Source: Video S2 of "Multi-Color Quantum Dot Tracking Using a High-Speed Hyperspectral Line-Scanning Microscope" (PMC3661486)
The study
The authors build a line-scanning microscope that records an emission spectrum at every pixel, so that up to eight colours of quantum dot (QD) can be tracked singly at once, and try it on membrane proteins of living cells.

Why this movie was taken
It is the test on Epidermal Growth Factor Receptor (EGFR). Live A431 human carcinoma cells carry EGF tagged with eight QD colours (525 to 800 nm), bound to EGFR; the EGFR inhibitor PD153035 is present to prevent endocytosis. Bottom left: raw data as red-green-blue, blue to red with increasing wavelength, with selected tracks overlaid; boxes 1-3 mark regions of selected QD pairs. Top left: tracks in x, y and time, coloured by emission peak (colour bar, nm). Right: separation (µm) against time for four pairs, named by box and emission peak; the text does not explain the dashed line. 27 frames per second, printed clock 0.00 to 14.56 s, scale bar 1 µm, pixels about 0.116 µm. QDs can blink.

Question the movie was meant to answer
How do individual labelled receptors move relative to one another over time?

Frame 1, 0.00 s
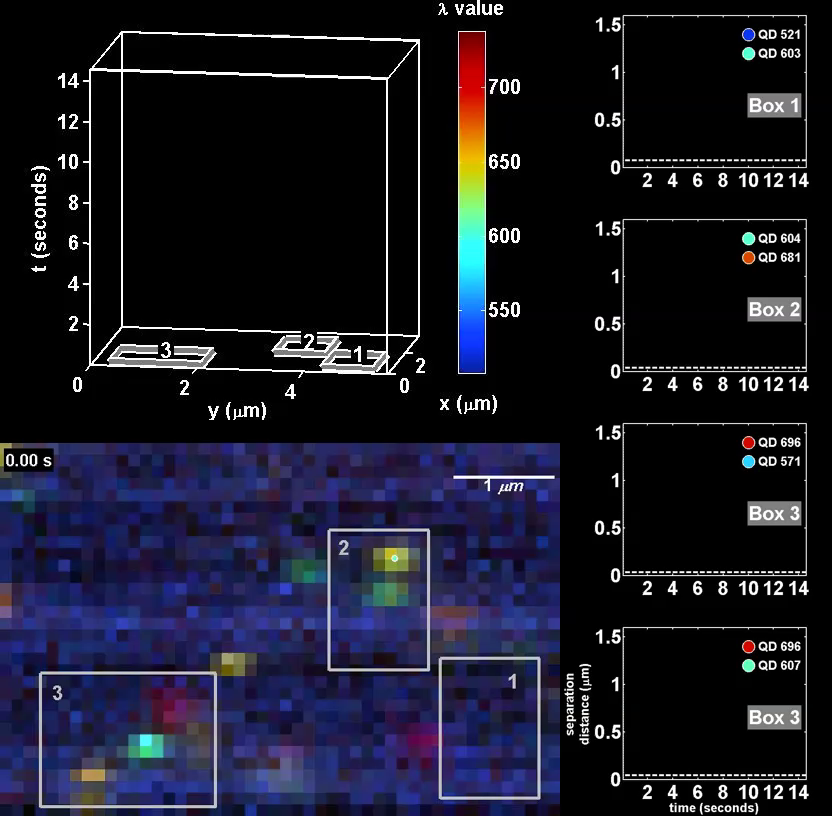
The system is the plasma membrane of a living A431 carcinoma cell, where EGFR spans the bilayer and diffuses laterally among lipids, other proteins and the cortical actin beneath. In other work, EGF binding opens the receptor's extracellular dimerization arm, two receptors pair, their kinase domains activate each other, and signalling and endocytosis follow. Here PD153035 occupies the kinase's ATP site, so ligand-bound receptors can still meet and dimerize, but they signal little and should stay at the surface. Each quantum dot reports one EGF, and so presumably the receptor holding it. A431 cells greatly overexpress EGFR, so most receptors are probably unlabelled, and a labelled receptor that looks alone may have an unseen partner.

The experiment asks whether neighbouring receptors wander independently, share a confined region or travel together. At time zero, labelled receptors are sparse. Two spectrally distinct ones lie roughly 0.35 µm apart in box 2, several occupy box 3, and box 1 holds no clear signal, perhaps because its receptors are elsewhere or their dots are dark. Differing emission separates such close neighbours. No trajectory or separation has yet accumulated, so this frame shows proximity only; it cannot reveal mobility or binding.

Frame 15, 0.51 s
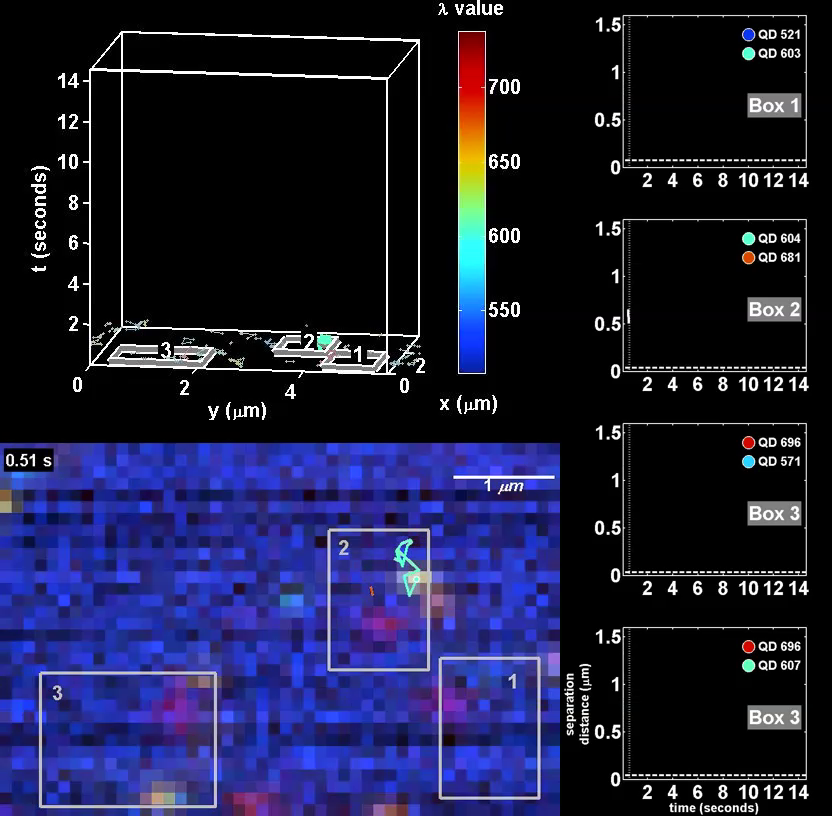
The receptor carrying QD 604 is diffusing freely enough to cross roughly half a micrometre of membrane within half a second. Its track in box 2 doubles back, changes direction sharply and ends only about 0.3 µm from its start. Such a path suits thermal motion through a fluid bilayer, probably slowed by crowding and the cortical actin mesh, rather than directed transport, though it is too short to prove either free diffusion or confinement.

The receptor carrying QD 681 joins it only near 0.4 s, and their first separations are about 0.5–0.65 µm. That is far beyond dimer contact, so the two are neighbours, not partners. QD 681's late appearance could mean it diffused in or its dot left a dark state. The close companion seen in box 2 at time zero is a different, shorter-wavelength receptor that fades before QD 681 is tracked.

Labelled receptors in box 3 also shift or vanish, but the pairs chosen for boxes 1 and 3 have no track yet.

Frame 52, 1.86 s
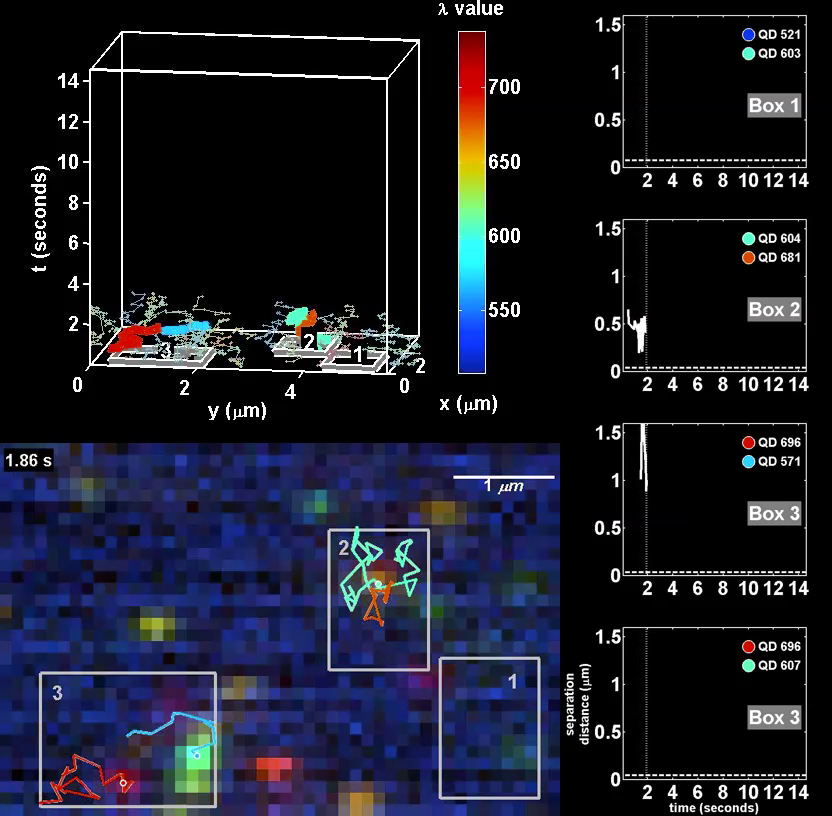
The two labelled receptors in box 2 are approaching and parting repeatedly without pairing. Their separation falls from about 0.6 to 0.2 µm and rebounds to about 0.55 µm, never reaching nanometre-scale dimer contact. The receptor carrying QD 604 does most of the wandering, crossing the box and returning over roughly 0.8 µm, while the one carrying QD 681 stays within about 0.4 µm. QD 681 may be slowed by an unlabelled partner or held in an actin-bounded patch, but so short a random walk could look compact by chance.

In box 3, the receptor carrying QD 696 meanders. The one carrying QD 571 covers nearly 0.9 µm within about a quarter of a second, then turns sharply. That turn argues against steady transport and fits rapid, probably monomer-like diffusion. Their separation rises above 1.5 µm and falls to about 0.9 µm, with no sign of coupling. The box 1 pair and QD 607 remain untracked.

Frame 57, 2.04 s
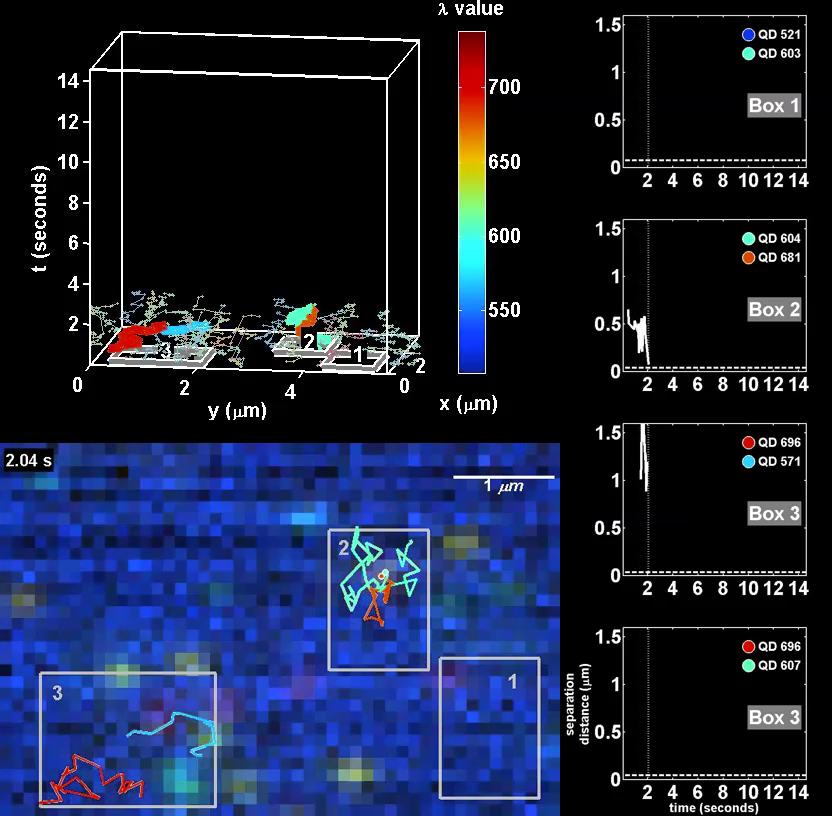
The two labelled receptors in box 2 have come close enough for pairing to become a real possibility. The separation between QD 604 and QD 681 drops to just under 0.1 µm at the end of the interval, and the two receptors now sit almost on top of each other in the region they had both been exploring. Both probably arrived by ordinary diffusion. The earlier reading of repeated approach without pairing now applies only up to 1.86 s.

An EGFR dimer places its ligands roughly 10 nm apart; the dots' size and localization error would widen the measured gap, so this approach could be contact, a near miss or brief sharing of an actin-bounded patch. One close point cannot distinguish them; sustained closeness and shared movement would favour a dimer.

In box 3, QD 571's track stops while QD 696 wanders on briefly, about 1 µm away, then also goes unlocalized. Blinking or missed detection is likelier than endocytosis on this timescale, especially with PD153035 present.

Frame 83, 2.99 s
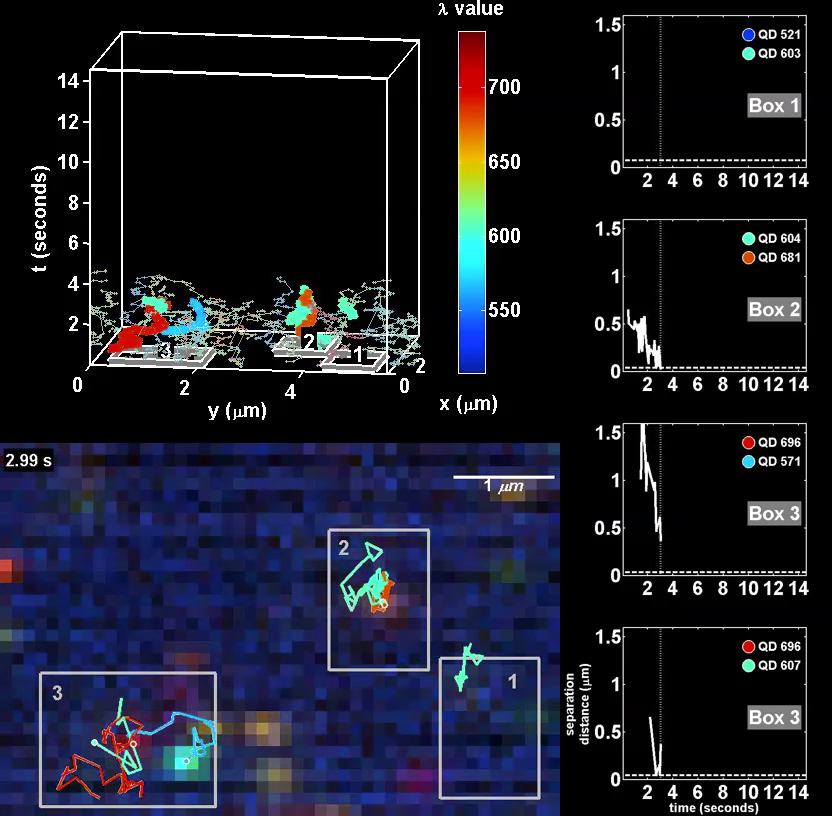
The two labelled receptors in box 2 now seem to share a small patch of membrane rather than having locked together at 2.04 s. Their separation swings repeatedly between about 0.3 and 0.05 µm, reaching the low end several times from about 2.6 s and again at 2.99 s. The receptor carrying QD 604, which had roamed most widely, now stays largely within QD 681's territory, a few tenths of a micrometre across. An actin-bounded corral would keep bringing them together, though intermittent binding, possibly with unlabelled receptors, could also slow QD 604.

In box 3, QD 696 and QD 571 are localized again, QD 571 close to where it was lost, which supports blinking over internalization. Their receptors approach from about 0.9 to roughly 0.4 µm. Newly tracked QD 607 closes on QD 696 from 0.65 to about 0.05 µm, then separates to nearly 0.4 µm: a brief encounter, with no lasting dimer.

Near box 1, QD 603's receptor is now tracked, but QD 521 is not, so their relationship remains unknown.

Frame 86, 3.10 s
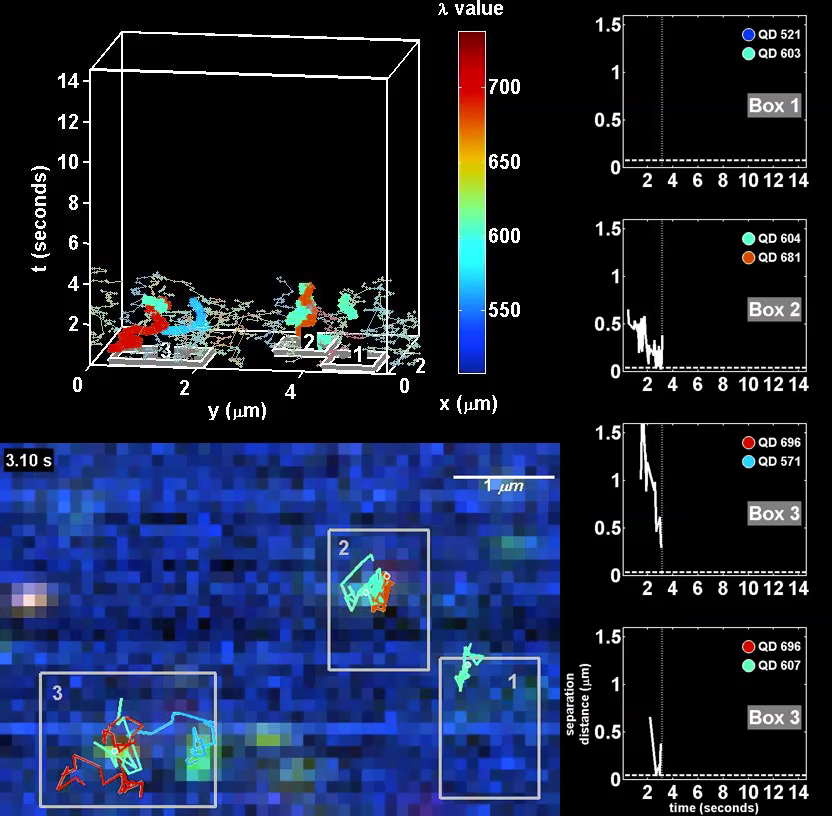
The two labelled receptors in box 2 travelled side by side for a moment and then parted, which suggests an encounter within a shared patch rather than a stable dimer. For roughly 70 ms after 2.99 s, QD 604 and QD 681 were mapped within about 0.1 µm of each other while both shifted by some 0.15–0.2 µm in the same direction. By 3.10 s they had separated to about 0.3 µm, QD 604 moving back toward the region it roamed earlier while QD 681 stayed near the edge of its own territory. In other single-molecule work on inhibitor-treated cells, EGF-bound EGFR dimers lasted about a second on average (PMC4375452), so a typical dimer would probably have held. A very short-lived contact remains possible, and two shared steps could be coincidence.

In box 3, QD 607's receptor moves about 0.2 µm, and its gap to QD 696 narrows from nearly 0.4 µm to about 0.3 µm or less by 3.03 s. QD 571 and QD 696 stay apart there; both are then lost by 3.10 s. QD 603's receptor drifts only about 0.1 µm in box 1, still without QD 521.

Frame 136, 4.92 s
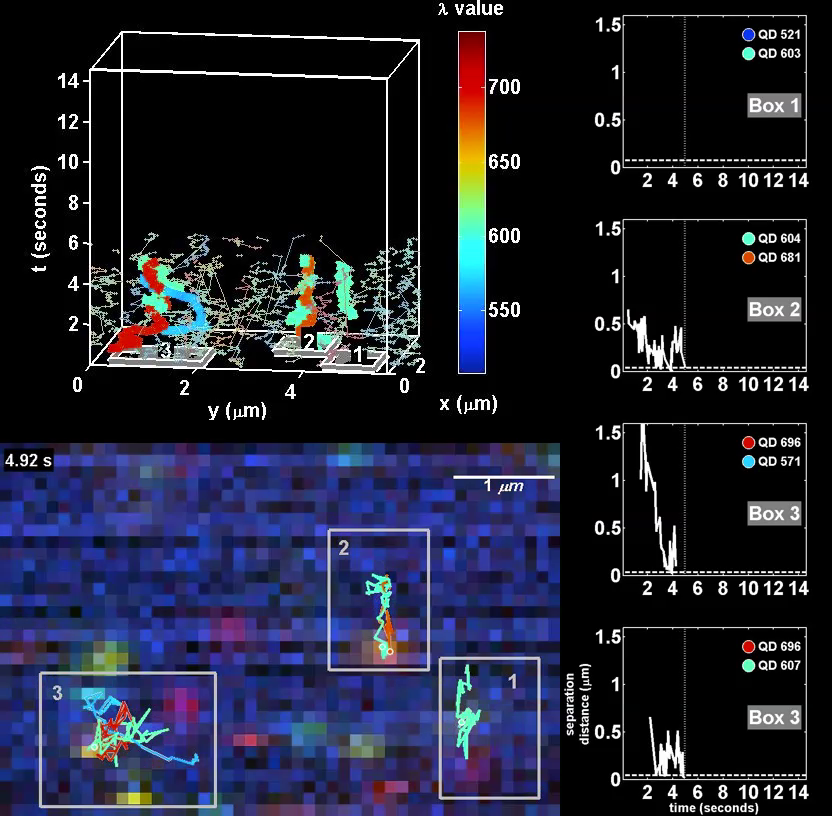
The two labelled receptors in box 2 have left their shared patch and met again about 0.6 µm away, which weakens the idea of a fixed corral. They nearly coincide around 3.9 s, then QD 681 moves off first and QD 604 follows. The gap reaches about 0.45 µm on the way and closes to roughly 0.05–0.1 µm by 4.92 s. A locked dimer would not open that far. Successive hops through the same gap in the actin mesh, or a shared membrane channel, would fit, as would chance; a new contact at the end is possible.

In box 3, QD 571's receptor returns across nearly 1 µm to QD 696 and comes within about 0.05 µm between roughly 3.7 and 3.9 s. It swings out to about 0.5 µm near 4.1 s, then is back within about 0.1 µm when tracking of the pair stops near 4.2 s, so its final parting is not seen. QD 696 and QD 607 keep meeting and separating by up to 0.5 µm. All three appear to share a domain without stable pairing.

QD 603's receptor ranges along a narrow path almost 1 µm long; QD 521 remains untracked.

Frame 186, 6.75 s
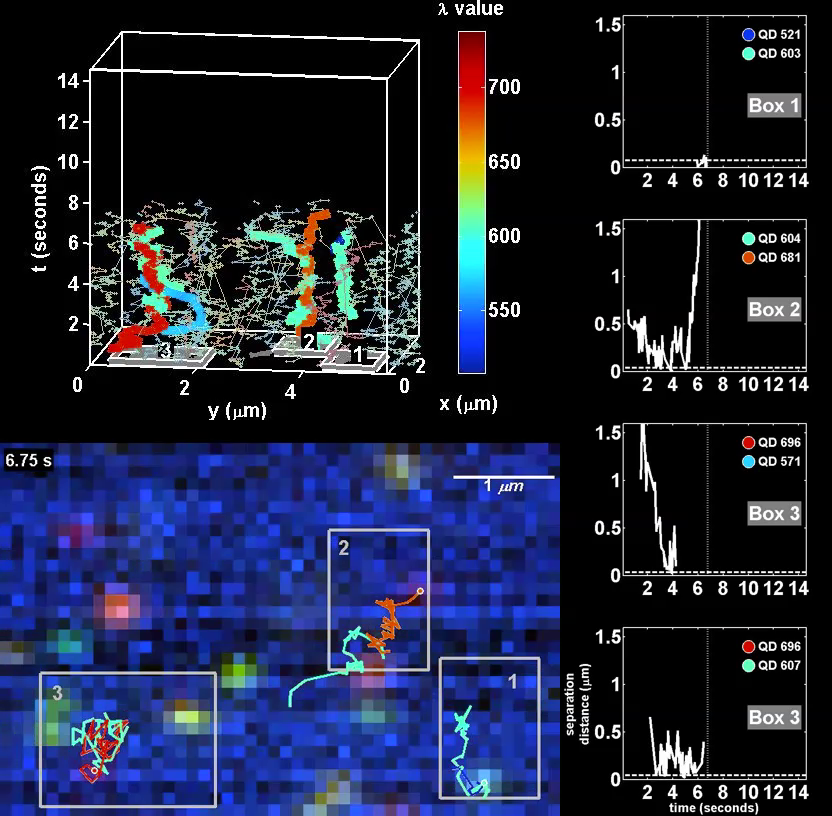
The two labelled receptors in box 2 now part decisively, so their contact at 4.92 s was at most brief. QD 604's receptor leaves from about 5 s, wanders off, then covers roughly 0.7 µm in about 0.3 s after 5.84 s. The separation climbs from about 0.05 to beyond 1.5 µm by about 6.1 s. QD 681 returns to its earlier territory before moving away on the far side. Such independent motion fits two mobile receptors whose diffusion is only transiently hindered.

Box 1 offers the best dimer candidate so far. QD 521 is finally tracked near 6 s, within about 0.1 µm of QD 603, and the two stay that close for roughly half a second while travelling several tenths of a micrometre. Shared displacement favours physical coupling, though so short an overlap could still be coincidence. QD 521's late detection may reflect blinking, so the pairing could be older.

In box 3, QD 696 and QD 607 remain in a shared domain, then diverge to about 0.4 µm before QD 607 is lost.

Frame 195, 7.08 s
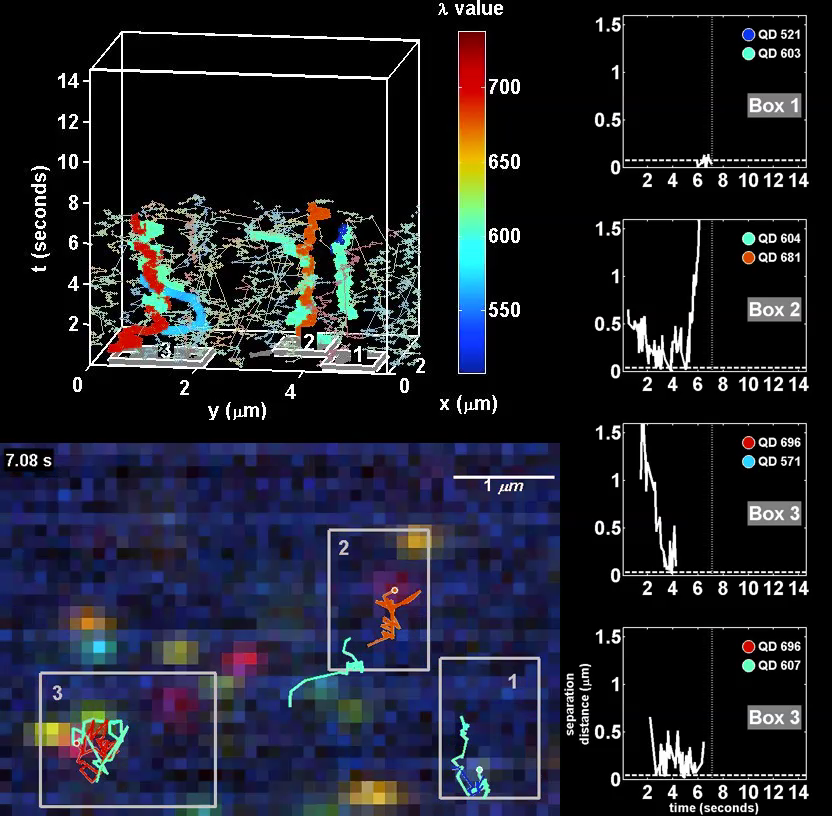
The box 1 receptors stay together, which strengthens the case for a dimer. QD 521 and QD 603 have now remained within about 0.1 µm for roughly a second, with small swings as expected from localization error alone, while both move around the same small area at the end of QD 603's path. Every close approach in boxes 2 and 3 opened again by several tenths of a micrometre; this one has not. A receptor pair bridged by dimerization arms could hold like this even with the kinase inhibited, because ligand drives that contact from outside. Co-confinement in a very small patch remains possible.

QD 681's receptor reverses its excursion, returning about 0.3 µm, so that outward step was not directed transport. QD 696's receptor crosses its familiar domain by a similar distance, without QD 607 to compare.

Above box 3, two unselected receptors of different emission close from about 0.6 to 0.2–0.3 µm and stay neighbours, an approach but not evidence of binding.

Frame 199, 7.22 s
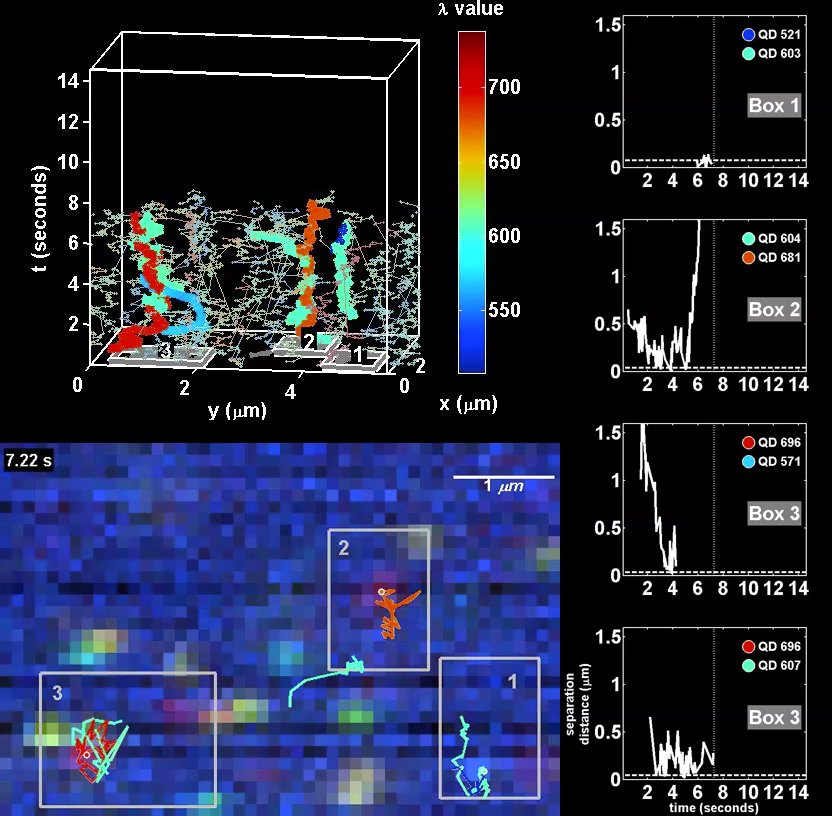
QD 607's receptor turns out to be still in QD 696's domain in box 3, so its earlier loss was probably a dark dot rather than departure. It is localized again near 7.15 s, about 0.2 µm from QD 696, down from the 0.4 µm measured before the gap. Parting and returning within a few tenths of a micrometre fits two receptors held loosely in one membrane domain, not a dimer.

The box 1 case gains nothing new: QD 603's receptor barely shifts, but the QD 521 separation trace does not advance. The dimer reading stands untested here, and a blink is likelier than dissociation.

QD 681's receptor goes unlocalized briefly and reappears about 0.13 µm away, close to localization error plus ordinary diffusion.

Above box 3, the two unselected neighbours stay within about 0.3 µm but appear to slip past each other, moving in different directions. That argues for independent receptors in close quarters rather than a bound pair.

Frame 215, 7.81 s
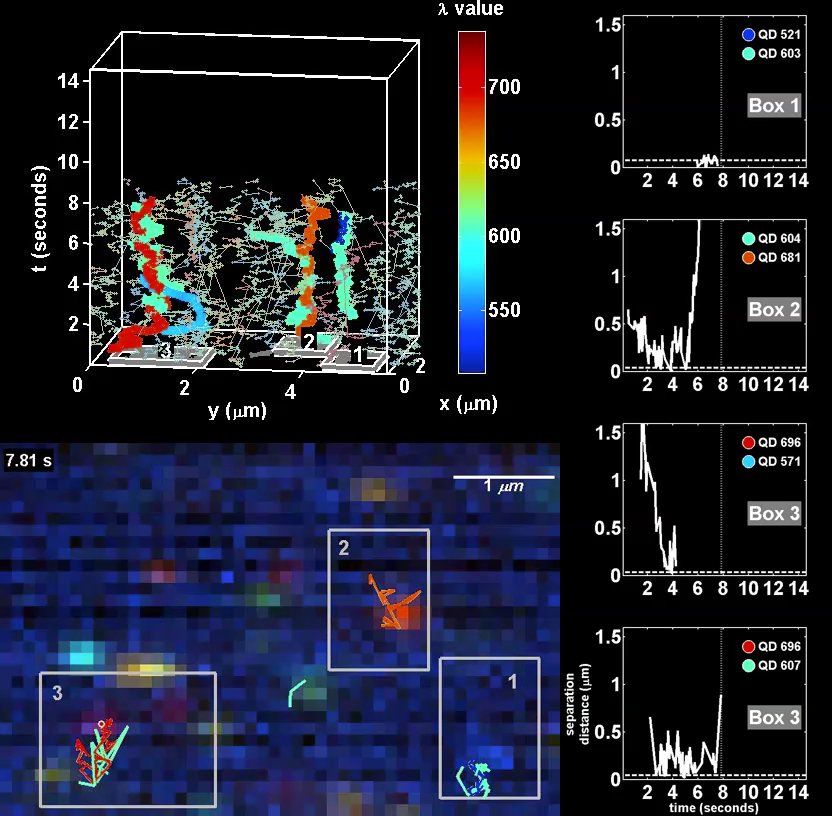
The shared domain in box 3 no longer seems to hold its two receptors together. QD 696 and QD 607 close from about 0.2 µm to well under 0.1 µm by roughly 7.35 s, yet by 7.77 s their plotted separation is nearly 0.9 µm, the widest yet for this pair. Their mapped positions lie at opposite ends of the domain, about 0.7 µm apart. That argues further against a stable dimer and suggests a leaky domain boundary, perhaps a passing gap in the actin mesh. The wide measurement follows a gap, so the route is unseen and a tracking mislink is possible.

In box 1, QD 521 is localized again from about 7.25 s, still within about 0.1 µm of QD 603, and the two are last measured together near 7.5 s. Closeness that survives a dark period and now spans about 1.5 s strengthens the dimer reading, without excluding very tight co-confinement.

QD 681's receptor edges a little farther out of its old territory by 7.41 s, then is not localized. A second long-wavelength dot occupies that territory while QD 681's signal is still visible, so the patch is probably open to other receptors too.

